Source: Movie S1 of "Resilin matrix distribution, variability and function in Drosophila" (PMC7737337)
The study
Resilin is an elastic extracellular protein matrix of insect cuticle, usually detected only indirectly by the blue fluorescence of the dityrosine bonds that cross-link it. The authors use GFP-tagged Pro-Resilin (the Resilin monomer) to map it directly in Drosophila melanogaster, and test its function by RNAi and Crispr/Cas9.

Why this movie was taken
It is part of the description of where and when the tagged protein is found during development. One whole animal is filmed during metamorphosis (pupal development). It carries a transgene for Pro-Resilin with GFP at its C-terminus, under the gene's own promoter; no knock-down or mutation is mentioned. Single panel, whole-mount fluorescence on a Leica DMi8. GFP is shown in red; there is no separate bright-field or dityrosine panel. The printed clock runs from 00:00:00 to 13:00:00, read as 13 h. The caption says "a time-lapse of 15 min", which probably means one image every 15 min (unsure). The scale bar appears to read 250 µm. No structures are labelled, and age at the start is not given.

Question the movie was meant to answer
Where in the animal is Pro-Resilin-GFP signal seen during metamorphosis, and does it change over time?

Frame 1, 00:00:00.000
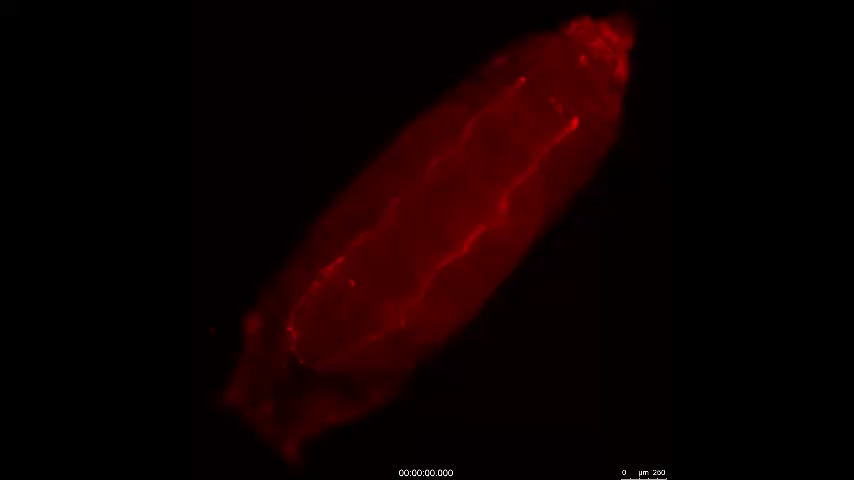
The animal is a Drosophila pupa enclosed in its puparium, the hardened last larval cuticle. Inside, larval tissues are being dismantled while adult epidermis grows from imaginal discs and histoblasts and later secretes adult cuticle. Where cuticle must bend and recoil, epidermal cells can secrete Pro-Resilin, which is cross-linked outside the cell through dityrosine into a rubber-like matrix. Here the gene's own promoter drives GFP-tagged Pro-Resilin, so the movie asks where the protein appears and whether its distribution changes over 13 h, without any perturbation.

At the start, signal is sparse. Two wavy, roughly parallel tracts run most of the body length, one on each side, and end in bright points near one pole. Their paired course suggests the dorsal tracheal trunks, whose lumen is lined by cuticle, but this is my guess; other work does report Pro-Resilin-GFP at tracheal endings [PMC9539844]. At the other pole, two widely spaced corner projections look like the everted anterior spiracles, which sit at the front of the puparium [PMC5226733], so this is probably the head end. A thin curved line inside the case there may be the edge of the body drawn back from it.

The diffuse glow and the wrinkled bright tip may be puparium autofluorescence or out-of-focus light, so they cannot yet count as Pro-Resilin. A faint rounded outline with a free rear edge, beside the brighter tract about two-thirds of the way back, could be an everted wing. If so, the pupa is already past head eversion, although no joint or hinge stands out yet.

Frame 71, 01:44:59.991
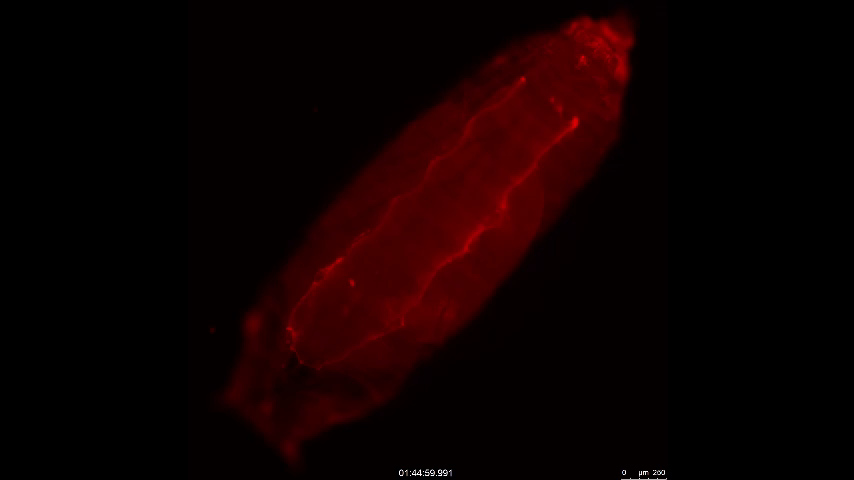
The pupa keeps nearly the same Pro-Resilin-GFP pattern over this 1 h 45 min: the two long tracts and their bright ends near the presumed rear stay put at steady strength. The fainter tract looks crisper than at first, but this happens while the clock still reads zero and then stops, so it is the recording sharpening its first image and not new secretion. The animal shows no head eversion or large body movement, either of which would have displaced the tracts.

Both tracts run into the curved line at the presumed head end, forming one long loop, so a cuticle fold or body margin is now as possible as tracheae.

A first small local gain begins on the flank outside the brighter tract, where fine streaks emerge and the tissue brightens by roughly a tenth while the tip of the case, the abdomen and the possible wing stay level. Epidermal cells there may be starting to accumulate Pro-Resilin-GFP, although so weak a gain cannot settle it. The rounded outline farther back, which could be an everted wing, does not change.

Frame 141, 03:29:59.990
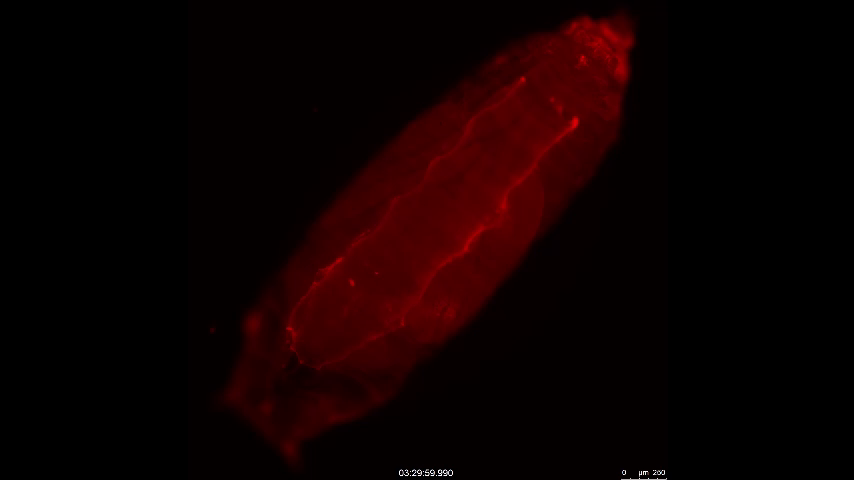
The pupa now shows clear local changes, confined to the front of the body. Beside the brighter tract, the faint streaks gradually draw together into a compact patch with sharper, folded edges, which brightens by another tenth. A small second spot also emerges in the body behind the spot already present, detectable by about 2 h and clear by 3 h 30 min. From about 3 h the tissue in front of these spots begins a faint, diffuse rise. All three build over successive images while the long tracts stay in place and barely change, so a whole-animal focus shift explains them poorly.

Epidermal cells there may be depositing Pro-Resilin-GFP, or folding tissue may be bringing existing signal into view. In adult insects Resilin occurs at wing hinges, and the patch lies where a hinge could be, just ahead of the rounded outline that might be a wing. That identity is a guess. The opposite flank, at about the same level of the body, brightens slightly too, but shows no such folded structure yet. The new spot could also be an autofluorescent body.

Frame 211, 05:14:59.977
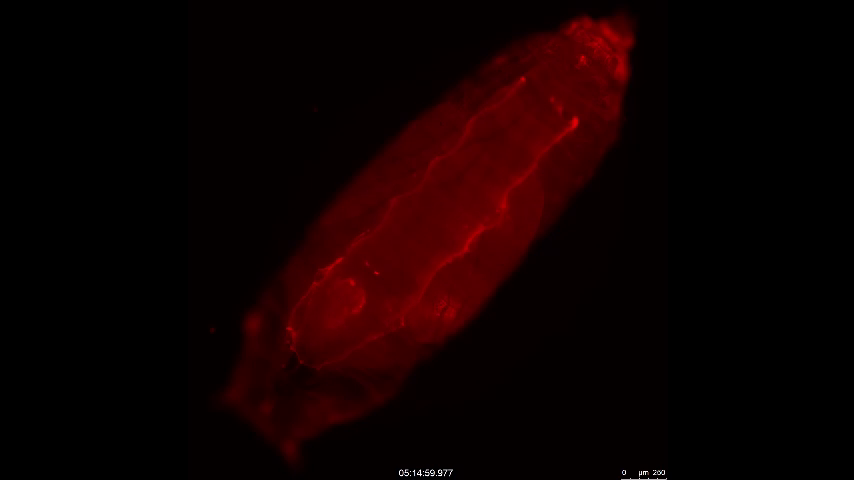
The pupa now shows a stronger local change: a rounded domain appears at the front of the body, inside the loop. It lies nearer the fainter tract, which may mean that the animal is slightly rolled. The tissue there was already rising diffusely. Its margin is first faintly visible at about 4 h 15 min, clear by 4 h 45 min, and by 5 h 15 min it is a bright, beaded rim around a brighter interior. The outline barely enlarges as it brightens, so the domain is gaining signal or rising into focus more than it is spreading. The tracts hardly change, which again argues against a whole-animal focus shift.

Epidermal cells may be depositing Pro-Resilin-GFP around a developing adult structure, or a folded tissue such as an everting disc may be pressing toward the surface. A gas bubble, known from early pupae, could also outline such a shape. The original spot now lies on the rim. The spot behind it brightens in place and gains a streak as a close partner, which suggests two fixed sites flanking the midline.

The folded side patch also keeps gaining, by nearly a fifth, and fine dots begin to show within it. The opposite flank gains by a similar fraction, which suggests a paired structure.

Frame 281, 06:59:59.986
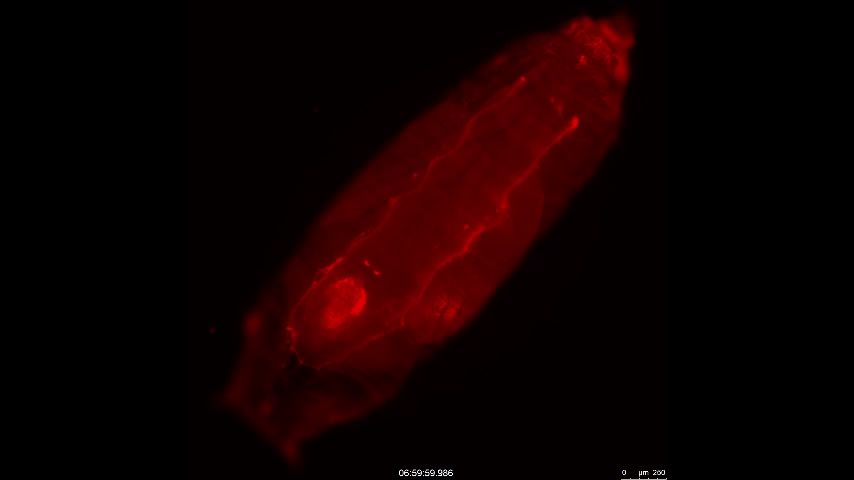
The pupa is building up Pro-Resilin-GFP in the rounded domain at the front. The signal rises steadily over the whole interval, first along the rim and then through the interior, until the domain is the brightest structure in the body. It stays in place and holds its size, an oval of about 310 by 210 µm, while the tracts change little. This favours local secretion by a fixed patch of epidermis over tissue pushing into view, and makes a gas bubble unlikely.

The new signal is also bilateral. The spot and streak behind the domain intensify as a close pair across the midline, and by 7 h a wider pair of small spots flanks the midline farther back, beside the tracts. The domain lies on this same axis. Such symmetry suggests adult cuticle patterning. A head structure is therefore likely, and the proboscis, where other work finds Pro-Resilin-GFP [PMC9539844], is one candidate; it is unproven here.

The folded side patch and the opposite flank each brighten by about a tenth, so they are still gaining at a slower pace.

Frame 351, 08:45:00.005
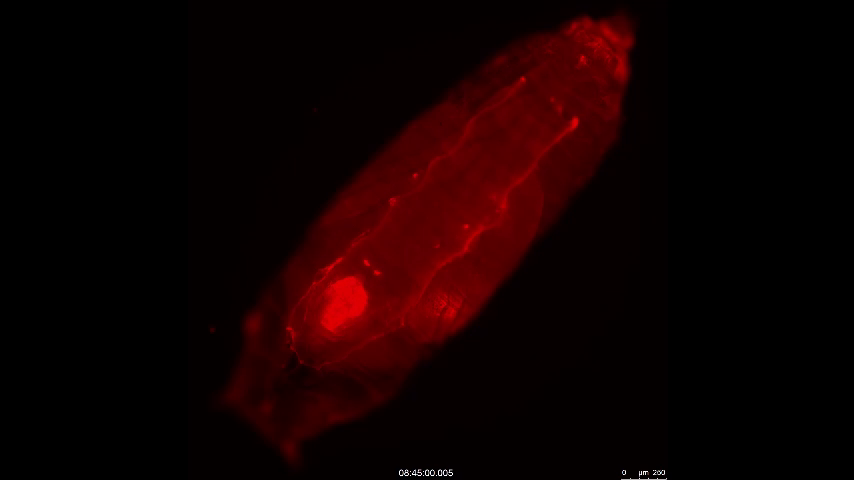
The pupa keeps accumulating Pro-Resilin-GFP in the frontal domain, whose interior fills in until it matches the rim. The rise is steep to about 8 h and then pauses. The same pause appears at unrelated sites, so it probably comes from the recording and does not show that these cells slowed together. Parts of the domain are now nearing the detector's ceiling, which could account for the slightly larger outline. The fixed position still supports sustained local secretion.

Behind the domain, small epidermal sites strengthen in a symmetrical series. The close pair and the wide pair become more compact and brighter. Between them, a spot barely visible at 7 h becomes distinct, and it sits directly across the midline from a brightening point on the fainter tract, giving a third pair. A faint smudge also begins farther back, beside the brighter tract. Such discrete, repeated sites suggest joints or cuticle attachments. Leg joints in a ventral view are one possibility, but I cannot trace legs.

The side patch shows clearer fine lines and gains a further seventh or so in brightness, with the opposite flank rising in step. The tracts barely change, so Pro-Resilin-GFP is rising site by site.

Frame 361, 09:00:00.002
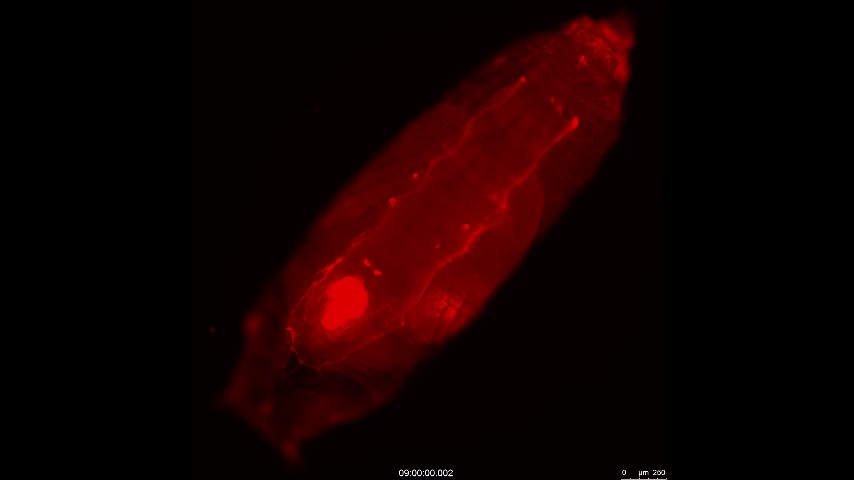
The pupa's small paired sites and frontal domain look stronger than 15 min ago, but most of this step is not biological: the long tracts and the wrinkled tip of the case, which should not change so fast, brighten at the same moment. Only a modest excess at the domain and paired sites is left as a sign that Pro-Resilin-GFP is still accumulating there. The frontal domain's interior goes from slightly mottled to uniformly bright. It has now reached the detector's ceiling, so brightness there can no longer report further deposition.

The side patch shows rows of dots and lines inside a rounded contour. The dots have been emerging for hours, so this single step sharpens them without creating them. The lattice suggests repeated cuticle units, and a compound eye is one reading. The dots lie roughly 23 µm apart, wider than fly facets of about 15 µm [PMC3141020], although this is close to what the image can resolve. The patch also lies behind the level of the frontal domain. A wing base therefore remains just as possible.

The paired sites and long tracts keep their places, so the pattern set up earlier is holding.

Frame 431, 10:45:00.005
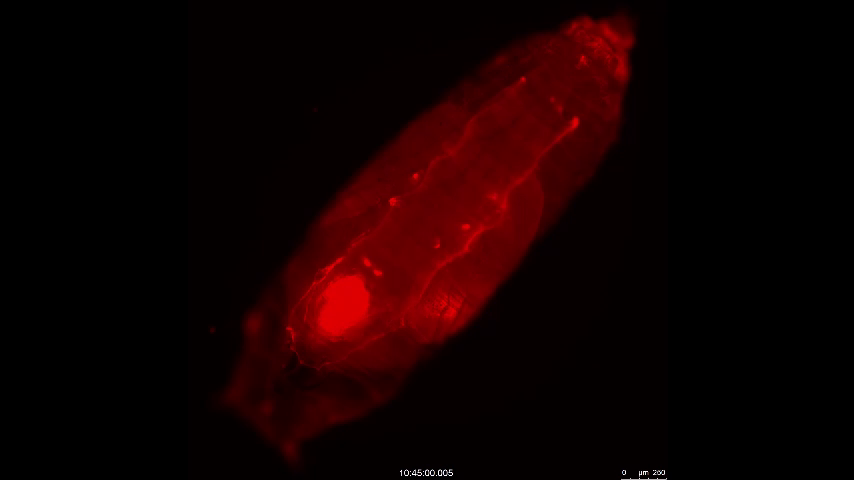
The pupa keeps depositing Pro-Resilin-GFP at the sites it has already established, and I see no new site. In the frontal domain the saturated area widens gradually, by about a quarter to a third, filling the indentations along its margin, while the surrounding tissue glows more. The domain stays centred in the same place, so this probably reflects weaker marginal regions reaching the detector's ceiling, plus scattered light, rather than tissue growth. It does suggest that Pro-Resilin-GFP is still accumulating, although the saturated core cannot show it.

The small paired sites also gain. The close pair behind the domain becomes fuller, and the inner spot farther back roughly doubles its contrast and brightens into a short curved shape, as if the protein were lining a small cuticle fold or joint. That is a guess. The smudge beside the brighter tract, farther back still, also strengthens.

The side patch keeps its lattice. Its raw brightness hardly moves, but the whole image dims slightly over this interval, and against unchanged parts of the case the patch gains nearly a tenth, as does the opposite flank. Both flanks are therefore probably still accumulating the protein, while the structures themselves stay fixed. The rear of the long tracts holds steady, consistent with protein or autofluorescence present from the start.

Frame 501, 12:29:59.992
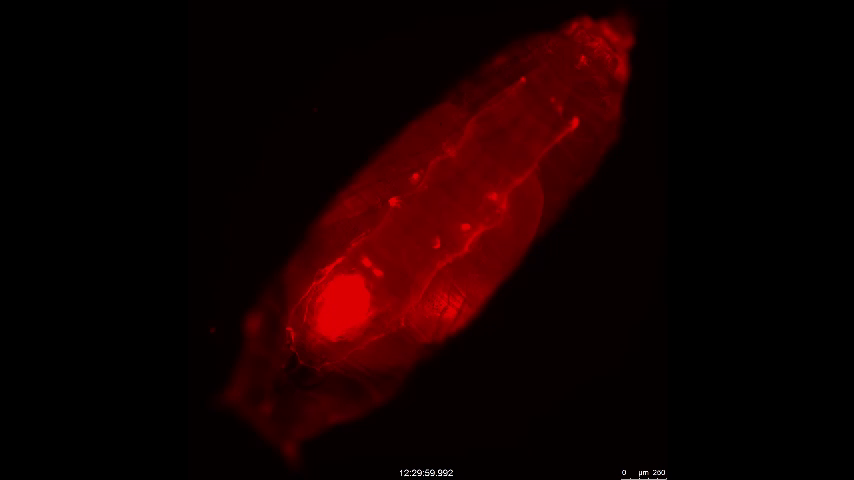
The pupa extends its paired series of Pro-Resilin-GFP sites toward the rear. Beside the brighter tract, a diffuse smudge gradually gathers into a distinct spot, while a faint point directly across the midline on the other tract strengthens more weakly, adding a fourth pair behind the domain. The sites just ahead also gain: the curved inner spot fills out, and its partner on the fainter tract develops short projections. Because these gains are slow and site-specific, continued local secretion explains them better than a focus change.

The three rearward pairs could correspond to repeated thoracic or leg structures, with Pro-Resilin-GFP marking future flexible joints, but I still cannot trace legs to confirm this.

The frontal domain's saturated area widens by about a fifth, so its margin is probably still gaining protein. The side patch and the opposite flank brighten again, more gently than before, and the patch's rows become a little clearer. The body does not move. The animal is still elaborating a fixed pattern.

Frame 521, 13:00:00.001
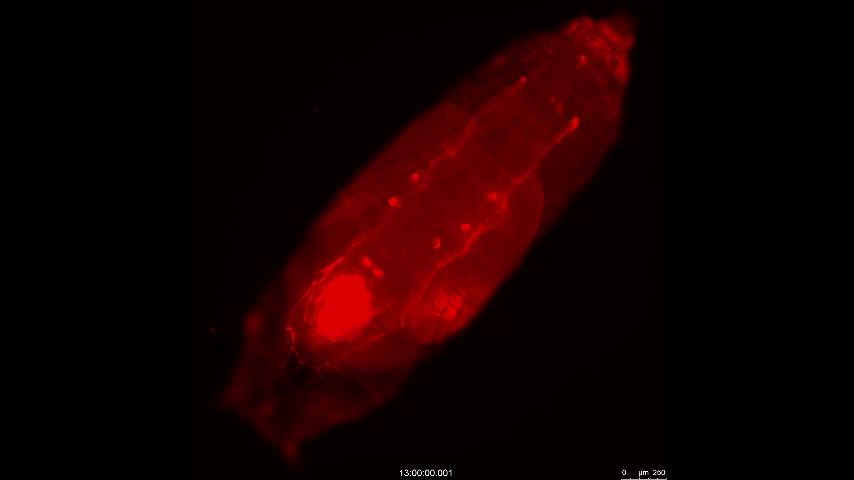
The pupa holds its Pro-Resilin-GFP pattern over this last half hour. No new site appears, the paired spots keep their positions and shapes, and any further filling of the frontal domain's margin is barely distinguishable from frame-to-frame variation. Half an hour is short beside the hours over which earlier sites built up, and the frontal core is saturated, so this does not show that secretion has stopped.

Across the 13 h, Pro-Resilin-GFP signal does change, through local accumulation. The side patch starts first and ends about twice as bright. The opposite flank also doubles. The frontal domain makes the strongest gain, and small bilateral sites build behind it, with the rearmost pair becoming clear last. Stable positions suggest that fixed groups of epidermal cells secrete the protein at different times, probably preparing flexible parts of the adult cuticle. The long tracts were present from the start and their rear parts changed little, so they may be older cuticle or autofluorescence. The identities of the side patch, an eye or a wing base, and of the frontal domain remain unproven.

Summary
The pupa is building adult cuticle inside the puparium. Where cuticle must bend and recoil, epidermal cells are known to secrete Pro-Resilin, which dityrosine bonds cross-link into an elastic matrix. Here the gene's own promoter drives the tagged protein, so a local rise in GFP reports accumulation but not whether the protein is secreted or cross-linked.

At 0 h the animal shows mainly two long tracts that change little later, so they may be older cuticle or autofluorescence. A side patch begins to brighten within the first 1 h 45 min, and by 3 h 30 min it has sharpened and a first midline spot is clear. The frontal domain begins a diffuse rise at about 3 h. Its outline is visible from about 4 h 15 min and clear by 5 h 15 min, and the core reaches the detector's ceiling by 9 h. Bilateral sites behind it emerge by 7 h, strengthen by 8 h 45 min and gain a fourth, rearmost pair by 12 h 30 min. The side patch and the opposite flank keep gaining and roughly double. Every site stays in place, which favours local production by fixed groups of cells. Nothing new appears by 13 h.

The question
The movie answers partly. It clearly shows that Pro-Resilin-GFP signal changes: it is sparse at 0 h and still weak at 3 h 30 min, strong in one frontal domain with paired sites behind it at 8 h 45 min, and fuller at 10 h 45 min and 13 h. The increase is restricted to about the front 60% of the puparium, and the rear third stays level.

It does not tell us which organs these are, because nothing is labelled and the animal's age and orientation are uncertain. Other work finds Pro-Resilin-GFP in the proboscis, near leg joints, at wing hinges and at tracheal endings [PMC9539844]. These are candidates for the domain, the paired spots, the flank patches and the tracts, but the movie does not prove any of them. The steady tracts and wrinkled rear tip cannot be assigned to Pro-Resilin without an untagged control. Saturation hides the frontal domain's later course, and small brightness shifts of the whole image make single 15 min steps unreliable.

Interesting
1. Sites start at different times: the side patch by about 1 h 30 min, the first midline spot by about 2 h, the frontal domain at about 3 h and the rearmost pair last, though not in strict front-to-rear order. Each group of cells may have its own developmental timer. I am fairly sure of the stagger, less so of the cause, since depth affects detection. Staged in situ hybridisation for the transcript, with confocal imaging, would test it.

2. The frontal domain brightens at its rim before its interior, and the interior catches up by about 8 h. Marginal cells may express first, or a curved surface may lie partly out of focus. I am moderately sure of the order. Optical sections at low exposure would separate these, and dityrosine imaging would show when cross-linking follows.

3. The side patch resolves into rows of dots and more than doubles in brightness, and the opposite flank at about the same body level doubles too, so this is probably a paired structure. It could be a compound eye or a wing base. The dots lie about 23 µm apart, against about 15 µm for fly facets [PMC3141020], and the patch lies behind the level of the frontal domain, so my confidence in the eye is low. Imaging both sides with an eye marker, alongside untagged siblings, would separate eye identity, Pro-Resilin and autofluorescence.

